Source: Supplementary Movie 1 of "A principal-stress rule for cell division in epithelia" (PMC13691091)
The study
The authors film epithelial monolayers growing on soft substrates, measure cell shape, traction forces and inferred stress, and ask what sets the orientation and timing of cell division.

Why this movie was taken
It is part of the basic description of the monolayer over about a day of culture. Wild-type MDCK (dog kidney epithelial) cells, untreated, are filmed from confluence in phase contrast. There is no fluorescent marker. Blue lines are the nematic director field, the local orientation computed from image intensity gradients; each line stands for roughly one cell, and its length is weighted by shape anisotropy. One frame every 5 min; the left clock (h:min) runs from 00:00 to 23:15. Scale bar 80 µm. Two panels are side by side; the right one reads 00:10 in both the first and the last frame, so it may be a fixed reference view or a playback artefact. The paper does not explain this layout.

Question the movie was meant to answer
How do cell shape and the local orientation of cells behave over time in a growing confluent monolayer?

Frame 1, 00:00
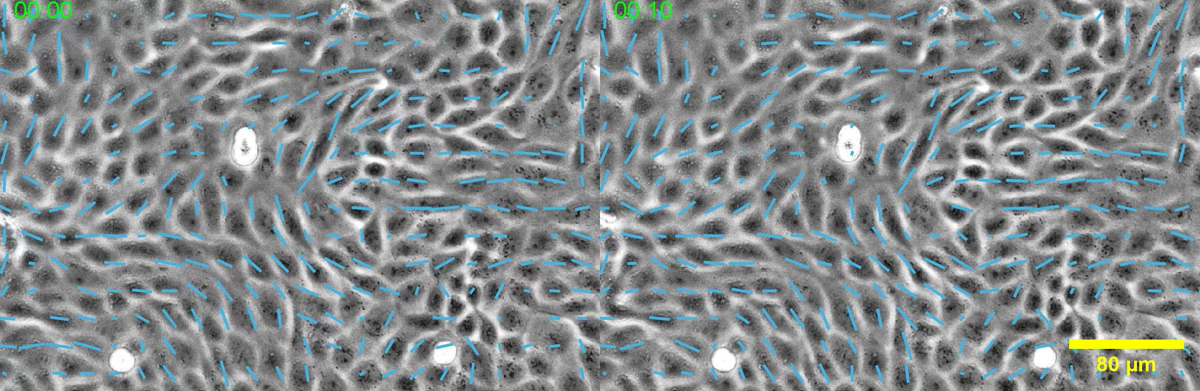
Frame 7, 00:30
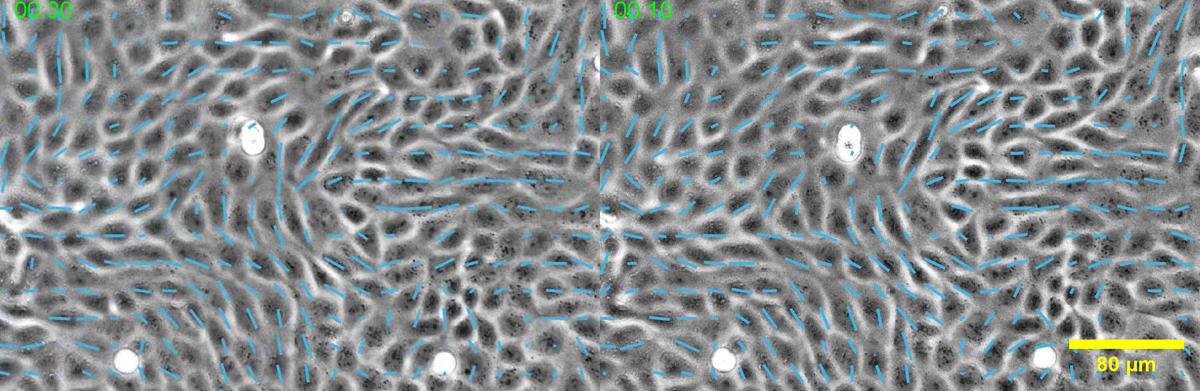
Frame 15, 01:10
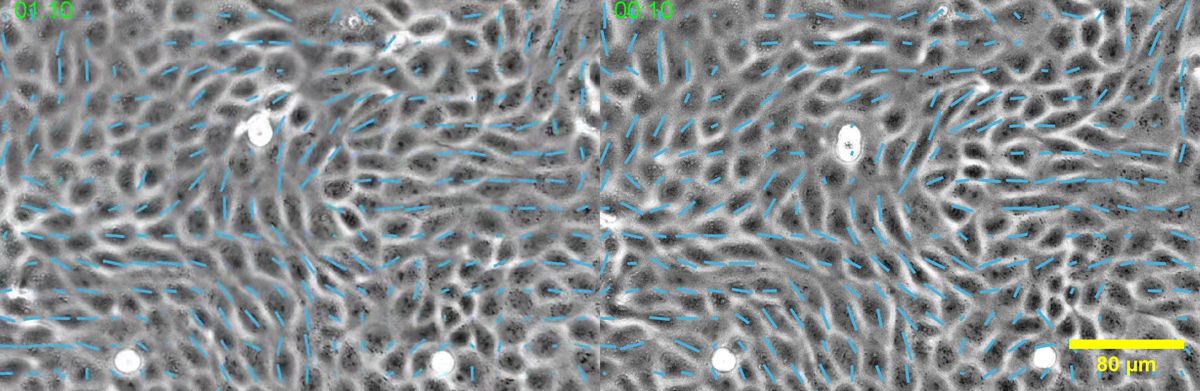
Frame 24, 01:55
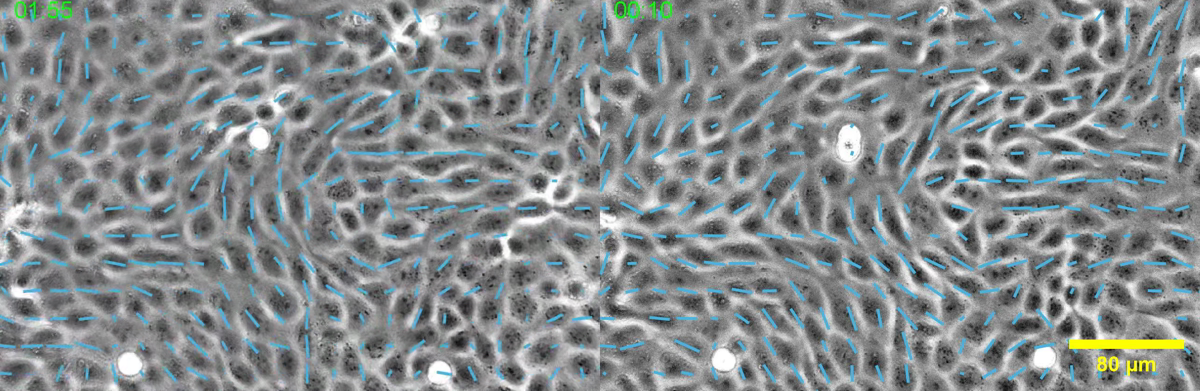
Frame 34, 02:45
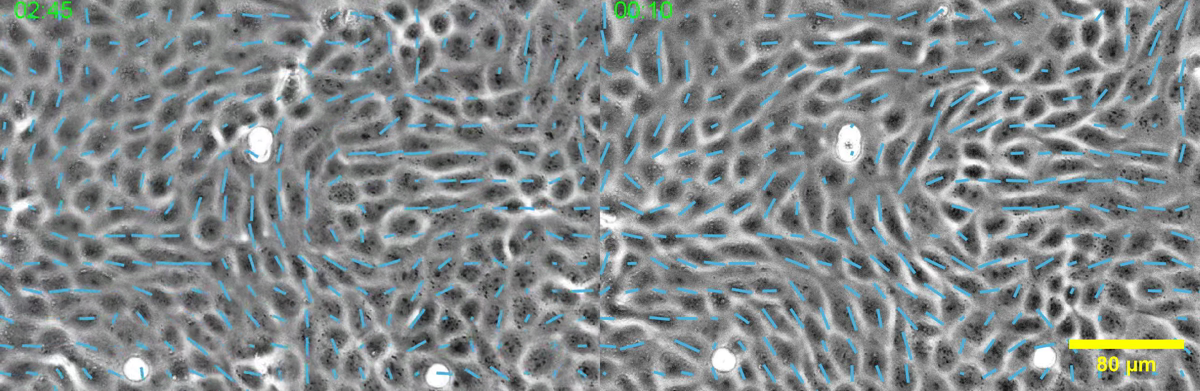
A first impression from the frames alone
Cells lose their elongation before most of the density increase, then shape stays flat while the sheet keeps crowding. Seen: long parallel cells with thick bright borders at 00:00 become polygonal and lower in contrast. By the notes' counts, clearly elongated cells fall from about 18% to 4% by 08:55, when cell number is up only about a fifth. They then barely change while the field adds roughly another quarter. The sharp early fading of borders (already visible by about 03:15) suggests cell height or tension relaxes as well as shape. Inference: this is a threshold-like or time-dependent relaxation (tension release, junction maturation, or response to the start of imaging or medium change) rather than gradual crowding. Neighbour alignment falls later than elongation, so the two may be controlled separately.

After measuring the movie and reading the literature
Cells round up before the sheet gets crowded
In one field of a growing dog-kidney cell sheet, cells lost about 80% of their elongation in ten hours, when only about 37% of the crowding had happened; why is not shown, and the paper's own averages over 15 movies show a smaller lead.

What could not be tested comes first: there is one MDCK field, no treated movie, and no comparison at matched density, so nothing here shows cause.

The sheet starts with domains of long, parallel cells and ends as a cobblestone of rounded ones. Movie 2 shows the same field without overlay, so I segmented cells there and checked outlines by eye.

The observation holds in this field (1 of 1). Mean aspect ratio falls from 1.68 to 1.46 by 9-12 h and only to 1.41 by the end; cells with aspect ratio above 2 fall from 21% to 4% and stay there. Mean area meanwhile goes 456, 388, 317 um2. At 10 h, 80% of the shape change but 37% of the density change is done. Half-times are 5.7 h for shape, 8.0 h for alignment and 11.0 h for density. The authors' director lines agree. Blur and contrast tests do not reproduce the full change, and sharpness recovers while shape does not. Borders fade earlier than shape changes.

The interpretation is partly right. A straight dependence on density fits poorly here, but there is no threshold: one exponential describes the decline. Anisotropic stress decays on nearly the same clock (5.7 h against 6.8 h). Within frames, cells in higher-stress places are slightly more elongated in 21 of 24 frames, above chance but with coefficients near 0.1, and not in the last three. The detrended time correlation is only 0.24, and a curved dependence on density fits nearly as well. In keratinocytes the paper's average stress falls more slowly than shape does in the one movie I measured.

The paper's averages temper the claim: over 15 movies shape is only somewhat ahead of area. Sheets stopped from dividing stay elongated for 22 h and keep their anisotropic stress, so a clock started by imaging is not the main cause. They also do not crowd, so they cannot separate division from density. Traction in those sheets does drop within about 2.5 h.

The keratinocyte movie repeats the pattern, 1.62 to 1.45 in 3 h with area down about 6%, though it began with gaps. Published MDCK shape data also narrow with maturation at a slowing rate (PMC9833828).

The phenomenon is real and can be read from the source's own curves, where it is described as densification. What remains is a larger lead over density in one field and a weak link to stress. The next test is shape against stress magnitude at matched density across existing movies.

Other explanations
(1) Ordinary density dependence with a shape floor: about 32%. For: in the 15-movie averages shape index is about 73% done at 10 h and area about 57% (my reading of Fig. S1b,d); quadratic in density R2 0.88; Fig. S4b shows order falling over a broad band of density. Against: half-times 5.7 vs 11 h in this field.
(2) Division itself removes elongation and stress (the authors' loop): not separable from either of the above here. For: mitomycin-C sheets keep shape index about 4.00-4.05 for 22 h and roughly constant anisotropic stress when treated on day 1, 2 or 3 (Fig. S12a,b). These sheets also do not densify, so they do not separate division from density.
(3) Start of imaging or pre-imaging wash: about 8% as main cause. For: in mitomycin-C sheets traction falls from about 120 to 87 Pa within about 2.5 h, and shape index dips 4.03 -> 4.00 by 5 h with area not falling; a PBS rinse precedes imaging. Against: the dip is inside the error bars and reverses, and Fig. S12a,b shows no early fall in anisotropic stress in day-1 sheets.
(4) Refocus or contrast artefact: about 3% for the whole effect. Sharpness drops 5.14 -> 4.11 in the first hour but is back to 4.9 by 10 h while shape stays round. Blurring frame 1 by 1-3 px gives aspect ratio 1.68-1.60 (fraction >2 down to 14%), contrast cuts 1.65-1.68, against 1.41-1.46 observed.

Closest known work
PMC13691091 (source; opened): same cells, same quantities plotted separately against time; shape loss attributed to densification. PMC9833828 (opened by passages): fits published MDCK aspect-ratio distributions at 32, 47 and 63 h; its parameter rises 7.5, 11.0, 12.5, i.e. shape narrows with maturation and the change slows, and it says area and shape must be read together to tell mechanisms apart. Same: maturing MDCK sheets round up at a slowing rate. Different: no continuous comparison with density or measured stress in the passages read. PMC7404176 and PMC11226658: not opened, abstracts only. Left as new: the size of the lead over density in one field and the weak local shape-stress link.

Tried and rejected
Refocus/contrast. Threshold-like switch: single exponential suffices. Segmentation choice: 3 of 3 thresholds agree. Strong local control of shape by stress: link present but weak, absent in the last 3 frames. Short-term coupling in time: 0.24 after detrending. Not done: FUCCI and MCF10A segmentation, other MDCK fields.

